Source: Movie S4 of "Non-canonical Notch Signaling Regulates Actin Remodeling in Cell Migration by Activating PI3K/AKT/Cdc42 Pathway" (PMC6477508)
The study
The authors treat two human triple-negative breast cancer cell lines, MDA-MB-468 and MDA-MB-231, with DAPT, a gamma-secretase inhibitor used to block Notch receptor cleavage, and study cell migration, the actin cytoskeleton and the signalling involved.

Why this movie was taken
It is one of four live-imaging movies, one untreated and one DAPT-treated for each line. This one is the DAPT-treated MDA-MB-231 cell; its untreated partner is Movie S3. Single panel, greyscale; it looks like transmitted light and no fluorescent marker is mentioned. Cells were on 35 mm dishes, moved to L15 medium 2 h before imaging, and filmed at 37°C on a spinning disk confocal workstation: 20 z-planes 4 µm apart, every 15 min for 12 h. The file has 166 frames but only about 51 distinct ones, so images repeat. No clock or scale bar is visible in the first and last frames. The DAPT dose for this movie (20 µM in other experiments) and the time of its addition are not stated.

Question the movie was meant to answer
What do the cell's shape, edge protrusions and movement look like over 12 h with DAPT, for comparison with an untreated cell?

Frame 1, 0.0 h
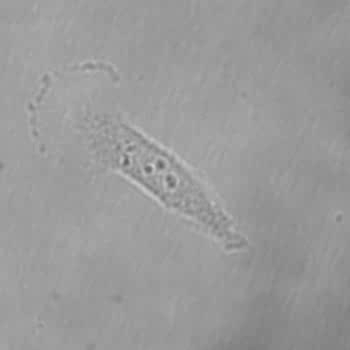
This is a single MDA-MB-231 cell, a mesenchymal-type breast cancer cell, already polarised for crawling. At its front, a broad, thin lamella fans out and ends in a beaded, interrupted arc, probably the ruffling lamellipodial margin where the edge folds upward; the sheet behind it is so flat that it gives almost no contrast. Granular cytoplasm, probably rich in organelles and vesicles, fills the base of the fan. Behind it lies the thicker body, whose straight, bright-edged sides suggest that it is under tension between front and rear attachments. The dense round bodies in mid-cell are probably nucleoli, though the nuclear envelope is indistinct; those nearer the front could be vesicles. The body tapers to a narrow tail with a blunt, folded tip, apparently still attached.

In crawling cells generally, Arp2/3-driven actin assembly pushes the front, integrin adhesions grip the substrate, and myosin II contraction pulls the body and frees the tail. DAPT blocks gamma-secretase, so cleaved Notch cannot release its intracellular domain to regulate transcription; other gamma-secretase substrates are affected too. The test is whether this front–rear machinery persists, speeds up or falters over 12 h. One still frame shows polarity, not movement, and cannot reveal a drug effect without the untreated partner.

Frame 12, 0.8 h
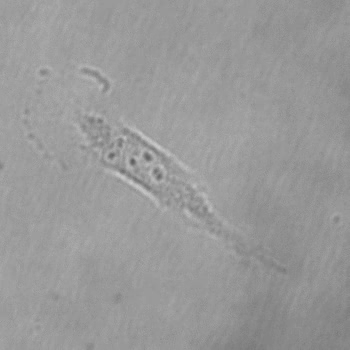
The cell creeps toward its lamella while its rear extends the opposite way, so it lengthens more than it travels. The dense bodies shift forward together, keeping their spacing, so the nucleus is probably being carried with the cytoplasm. The granular cytoplasm behind the fan gathers into a narrower column as the cell slims.

The front edge stays active but makes little net advance. Its beaded ruffles fade, then one flank folds into a thick ruffle and draws slightly inward while the opposite flank spreads outward. Patchy actin assembly, with weakly held regions lifting and folding back, could produce this.

The blunt rear tip becomes a thin process reaching well past its former end by 0.3 h, then shortens slightly and roughens before thinning again. This corrects my earlier view of a simple attached tail: stretching from a fixed tip cannot explain outward growth. A secondary protrusion is likelier, though unfolding of a previously hidden tail remains possible. None of this yet identifies a DAPT effect.

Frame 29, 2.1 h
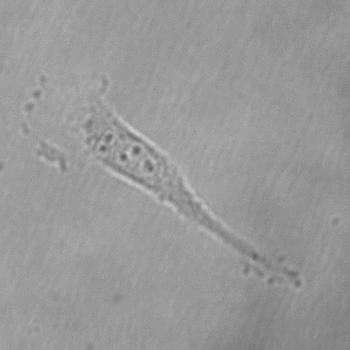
The cell is now protruding at both ends, so it is being pulled longer instead of crawling cleanly. The three nucleolus-like bodies move toward the lamella with their spacing kept, mostly before about 1.5 h, then nearly stall. The rear tip holds until then and afterwards pushes farther away from the body.

That tip also changes character: the thin process broadens into a small fan with beaded, ruffle-like margins on both sides. This strengthens the case for a secondary protrusion, probably a second site of actin assembly, over simple unfolding of a tail. The shaft behind the nucleus narrows and straightens, consistent with tension between two adherent ends.

The main front makes almost no net advance, although its ruffles shift from flank to flank and end as a thick fold on one side. Lamella turnover without stable new adhesion could explain this. The dense bodies nearest the front rearrange relative to one another, favouring vesicles over nucleoli. Whether DAPT contributes to the two-ended protrusion remains open.

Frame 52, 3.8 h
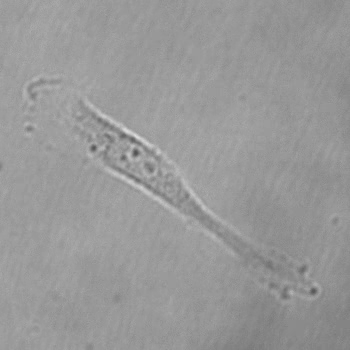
The cell is still held between two active ends, and its nucleus has effectively stopped: the three nucleolus-like bodies finish almost where they began. The rear fan creeps away from them until about 3.2 h, then nearly stalls, while the front margin makes no net advance. The cell therefore lengthens modestly at its rear without crawling. The previously rippled body sides straighten, consistent with balanced pull from both ends.

At the front, ruffling moves from one flank to the other, merges into a continuous arc along the first side by 3.2 h, then shifts to a curled fold on the opposite flank. Actin assembly is evidently active but probably fails to keep one direction or build lasting adhesions. Granular cytoplasm and one dense vesicle move forward past the static nucleus from about 3.2 h, so transport or flow into the lamella continues without nuclear advance. The rear fan's ruffles shift outward toward its tip, supporting a true second protrusion. A DAPT effect still cannot be separated from this cell's normal behaviour.

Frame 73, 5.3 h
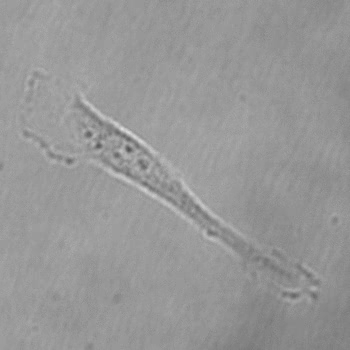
The nucleus resumes a slight advance while both cell ends stay about where they were. The three nucleolus-like bodies keep their spacing and move toward the lamella mainly between 4.6 and 5.0 h, then stall. The rear tip makes no net retreat, so the nuclear pause was not permanent, but adhesion there probably still holds the tail.

At the front, the curled fold breaks into beads by 4.3 h. The opposite flank then ruffles and spreads sideways, its margin becoming a continuous beaded band by 5.3 h, so actin-driven protrusion is again redirected more than extended forward. The rear fan widens, collapses along its sides by 4.8 h and partly re-spreads, showing repeated protrusion rather than passive stretching. A small bump on the shaft appears by 4.6 h and persists in place, possibly a membrane fold over a local attachment.

Dense vesicles reshuffle ahead of the nucleus, while granular cytoplasm extends into the shaft behind it, so organelle movement is not simply forward. DAPT's contribution remains unresolved.

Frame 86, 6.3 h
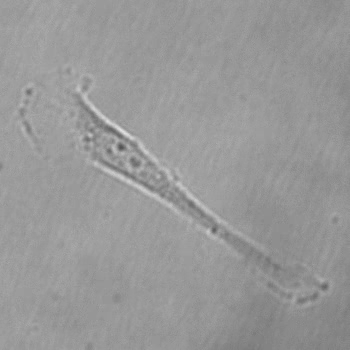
The nucleus inches toward the lamella inside a cell that lengthens only by a percent or two. The three nucleolus-like bodies keep their spacing and drift forward slowly, moving farthest after 6.1 h. The body tapers more sharply behind them, yet the rear tip extends slightly outward, so the nucleus is probably pulled forward against a tail that is still held.

The front remodels without clear net advance. Its beaded flank breaks into thick clumps by 5.6 h, isolated by 5.8 h, as ruffles probably fold up and disassemble. By 6.1 h a thin leading arc reforms and the opposite flank ruffles; that arc becomes more continuous by 6.3 h, suggesting renewed actin assembly.

The rear fan narrows at 5.6 h, then re-spreads with a dense knob at its tip, so both ends remain active. The shaft bump flattens into a dense spot without moving away, consistent with a fold pulled taut. The vesicles ahead lose their distinct pairing, though focus may contribute. This persistent two-ended activity still cannot be attributed to DAPT.

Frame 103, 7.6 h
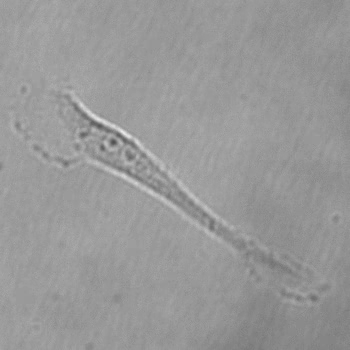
The nucleus keeps advancing while both ends hold, so it is being moved forward within a cell that no longer stretches on balance. The three nucleolus-like bodies shift together toward the lamella until about 7.3 h, then stall, yet the rear tip shows no net retreat. Whatever draws the nucleus forward, probably actomyosin, does not bring the tail with it.

The front reaches farther ahead by 7.1 h but then gives back much of that gain. Its ruffles first form a beaded arc around one flank by 6.5 h; that arc breaks into clumps, and by 7.6 h the opposite flank carries a continuous band joining the body side. Actin assembly is again redirected before the new edge is consolidated.

The rear fan narrows, re-spreads by 7.0 h, shrinks to a dense knob by 7.3 h, then ruffles again, including closer along the shaft. The shaft's dense spot stays nearly in place while the nucleus moves away from it, so it may still mark a local attachment to the dish. Without the untreated partner, none of this can be attributed to DAPT.

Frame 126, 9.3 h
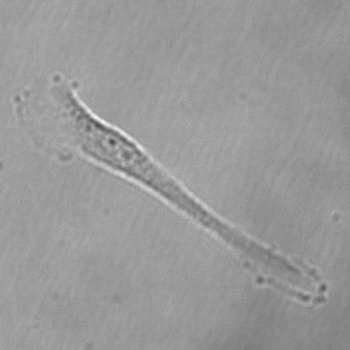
The cell is in a stalemate: its length holds and neither end wins. The nucleus creeps forward around 8.1 h, holds until nearly 9 h, then slips back, its two clearest nucleolus-like bodies moving together to nearly their starting place by 9.3 h. Such a reversal would fit elastic pull against a still-attached rear, so the earlier slow advance is not steady crawling.

At the front, the continuous ruffle breaks into clumps by 7.9 h. The opposite flank raises a band at 8.1–8.4 h, which breaks up and then reforms as beads, leaving that margin slightly farther out sideways while the leading edge makes no clear forward gain. Actin assembly probably keeps changing site before adhesions mature. Dense vesicles collect along that same flank from about 8.5 h, perhaps by transport or flow.

The rear tip stays put. Its dense knobs merge into a hook by 8.7 h, then the fan broadens and ruffles along both sides by 9.3 h, so protrusion persists there. The shaft's dense spot fades; an attachment could have dissolved or a fold smoothed out, and the contrast cannot say which. DAPT's role remains unresolved.

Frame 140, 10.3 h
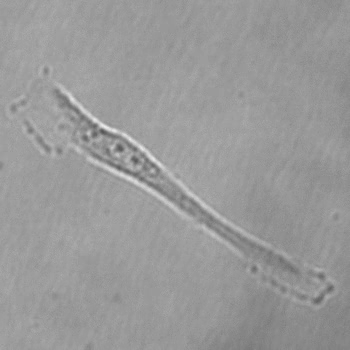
The nucleus backs away from the lamella, probably because the balance of pull shifts toward the rear. Its two clear nucleolus-like bodies hold until about 9.8 h, then move rearward together with their spacing kept, continuing the slip seen by 9.3 h after a pause. The rear tip meanwhile edges slightly outward, so this end is probably pulling as an active protrusion and not merely recoiling as an attached tail. The body around the nucleus also slims a little, so squeezing by the cortex could help to push the nucleus back. A lasting reversal of polarity is not yet shown.

The front still protrudes. A continuous arc rises around one flank by 9.6 h, breaks into clumps as the edge draws in, and by 10.3 h is replaced by a thick band on the opposite flank, with only a marginal net advance. The thick body side extends farther into the lamella, leaving less flat sheet, perhaps because the cortex there is being pulled straight.

The rear fan's ruffles scatter into beads at 10.1 h, then join into a band across its tip. A round body sits against the shaft only at 10.1 h, perhaps a short-lived bleb. DAPT's contribution remains unresolved.

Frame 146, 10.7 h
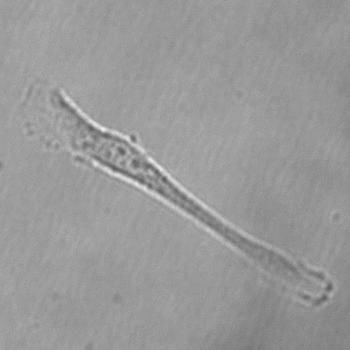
The cell gives ground at its front while its rear holds, so a length that had stayed nearly constant for hours shortens modestly. The lamella margin draws back toward the body by 10.5 h and does not recover. Its thick flank ruffle gives way to faint arcs and scattered beads, as expected if actin assembly weakens there and adhesions let go. The two nucleolus-like bodies slip rearward together only slightly, mostly by 10.5 h. The nucleus therefore barely moves, and the front retraction is not yet a reversal of polarity.

The rear tip stays put, but its fan becomes more compact: the beaded ruffle along one flank fades and a dense, hooked rim remains around the tip. Granules line up behind the nucleus at 10.5 h and then along the narrowing body, perhaps vesicles entering the shaft. A small bump on the body side by 10.7 h could be a fold or bleb; its origin cannot be traced. DAPT's role remains unresolved.

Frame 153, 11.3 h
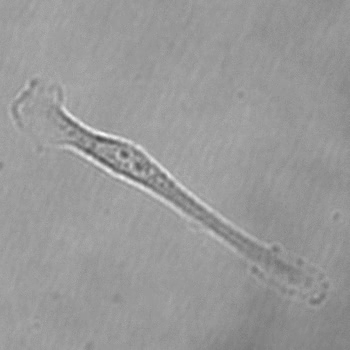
The cell rebuilds its front within about 25 minutes, so the retraction I described at 10.7 h was temporary. The lamella margin pushes outward again by 11.1 h as a beaded arc. It then holds its ground while the beads join into a continuous ruffle by 11.3 h, consistent with renewed actin assembly. Behind it, the granular front of the body narrows into a neck with straight sides, probably drawn in by cortical contraction or tension.

The nucleus does not follow: its two nucleolus-like bodies slip slightly rearward together by 11.1 h, then hold. Front protrusion thus remains uncoupled from nuclear movement. The rear tip stays nearly in place, but its hooked rim breaks up and beaded ruffles spread along both sides of the fan toward the shaft, so protrusive activity moves away from the tip.

The body-side bump disappears, and others on the shaft at 11.1 h largely flatten by 11.3 h, favouring short-lived blebs or folds over fixed attachments. DAPT's role remains unresolved.

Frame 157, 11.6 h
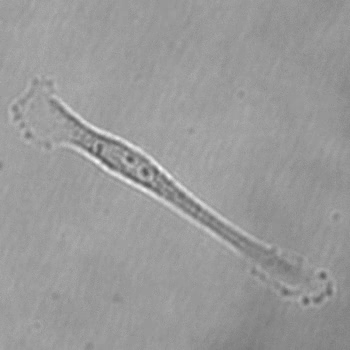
The nucleus slips rearward again, farther than in the last interval, while both cell ends stay spread. Its two nucleolus-like bodies move together with their spacing kept, and the bulge around them shifts back and smooths, so this is real displacement and not only the sharper focus. With the front margin holding and the rear tip edging slightly outward, the rear probably now wins the internal tug of war, through actomyosin pull or weaker forward coupling. The cell as a whole has not reversed.

At the front, the continuous ruffle breaks into beads spread around most of the fan, and the fold on one flank flattens, leaving a clear, thin sheet. Actin-driven ruffling has probably become patchy without the lamella losing its grip. At the rear, ruffles fade on one side and gather into dense knobs around the tip, returning protrusive activity there.

A dense, bent structure appears ahead of the nucleoli, perhaps a nuclear envelope fold or a vesicle. DAPT's role remains unresolved.

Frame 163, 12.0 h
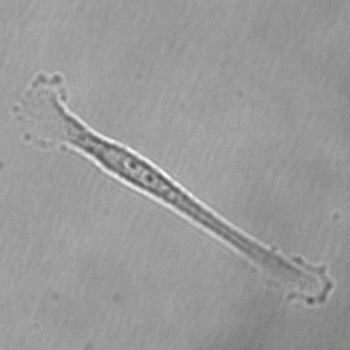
The cell ends the movie still held between two protruding ends, with its nucleus still drifting toward the rear. The two nucleolus-like bodies keep their spacing and slip back in each step, also shifting slightly sideways as the body around them slims to about two-thirds of its starting width. Since neither end retreats, the nucleus is probably being redistributed by internal pull or squeezed back by the narrowing cortex; the cell is not reversing.

At the front, one flank raises a curved ruffle at 11.8 h, which breaks into dense knobs and extends back to the body side by 12.0 h, while beads elsewhere on the margin fade; actin assembly again probably changes site. The rear ruffle becomes a straight band along one flank, then a hooked rim around the tip. The bent structure ahead of the nucleoli is gone by 11.8 h, which weakens a stable nuclear-envelope fold.

Across 12 h, protrusion persisted under DAPT, but nuclear advance over roughly the first 8–9 h gave way to rearward drift. Whether DAPT caused this requires comparison with Movie S3 and more cells.

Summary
This MDA-MB-231 cell starts polarised, with a broad lamella in front and a short, blunt tail (0.0 h), then becomes two-ended. By 0.3 h the tail sends out a thin process, which by 2.1 h carries its own ruffling fan. From then on, both ends probably assemble actin and grip the dish, while myosin II tension between them may keep the body straight-sided. Cell length grows by roughly 40%, nearly all at the rear and before 3.8 h, then changes little. The front makes little net advance; ruffles rise, bead and shift between flanks without consolidating.

The nucleus, followed by its probable nucleoli, moves toward the lamella in steps: fast until about 1.5 h, paused until about 4.5 h, then slow until about 8 h. It covers nearly a quarter of the starting cell length. From 9 h it slips rearward, losing about 60% of that gain. The body around it narrows to about 85% of its first width by 4.3 h, holds, then slims to about two-thirds during the rearward slip. The lamella briefly retracts by 10.5 h and rebuilds by 11.1–11.3 h. At 12.0 h both ends are still spread and neither has let go.

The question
With DAPT, this cell becomes a long, slim spindle with active protrusions at both ends and does not translocate cleanly. Comparing 0.0 with 3.8 h shows the elongation and the new rear fan. Comparing 8.5, 10.7 and 12.0 h shows the held ends, the nuclear reversal and ruffles that keep changing site. The lamella also ends narrower than it began.

The untreated cell in Movie S3 starts differently, with a broad one-sided lamella and a curved rear edge. Yet it too carries fans at both ends by about 5 h, becomes a narrow spindle by the end, and moves its dense nucleolus-like body back and forth along its length. Two-ended spindle shape, beaded ruffles and nuclear reversal are therefore not specific to DAPT. MDA-MB-231-derived lines also include spindle cells with a small lamellipodium at each end, described as poorly motile, without this drug (PMC8833404). One cell per condition, no scale bar and an unknown time of drug addition leave any effect on migration open. The 15-min sampling could miss faster ruffle dynamics.

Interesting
First, the nucleus moves forward and back while both ends hold. It may report a shifting balance of pull, squeezing by the narrowing body, or microtubule motors. The displacement is clear, the cause a guess. Laser-cutting either shaft or inhibiting myosin II, with labelled nuclei, would test it.

Second, the line joining the two clearest nucleoli turns roughly 20° between 0.0 and 7.6 h, toward the cell's long axis, and stays there at 12.0 h. The nucleus may rotate or deform as the body slims. I am moderately sure of the turn, since focus varies. Three-dimensional imaging of labelled chromatin and lamin, with LINC-complex disruption, would separate these explanations.

Third, ruffling repeatedly swaps flanks at the front while the rear fan also persists. Adhesions may fail to mature, or Rac activity may wander. The swapping is clear, the mechanism uncertain. Rac biosensor and paxillin imaging with and without DAPT would test this, and restoring Notch intracellular domain would test Notch dependence.

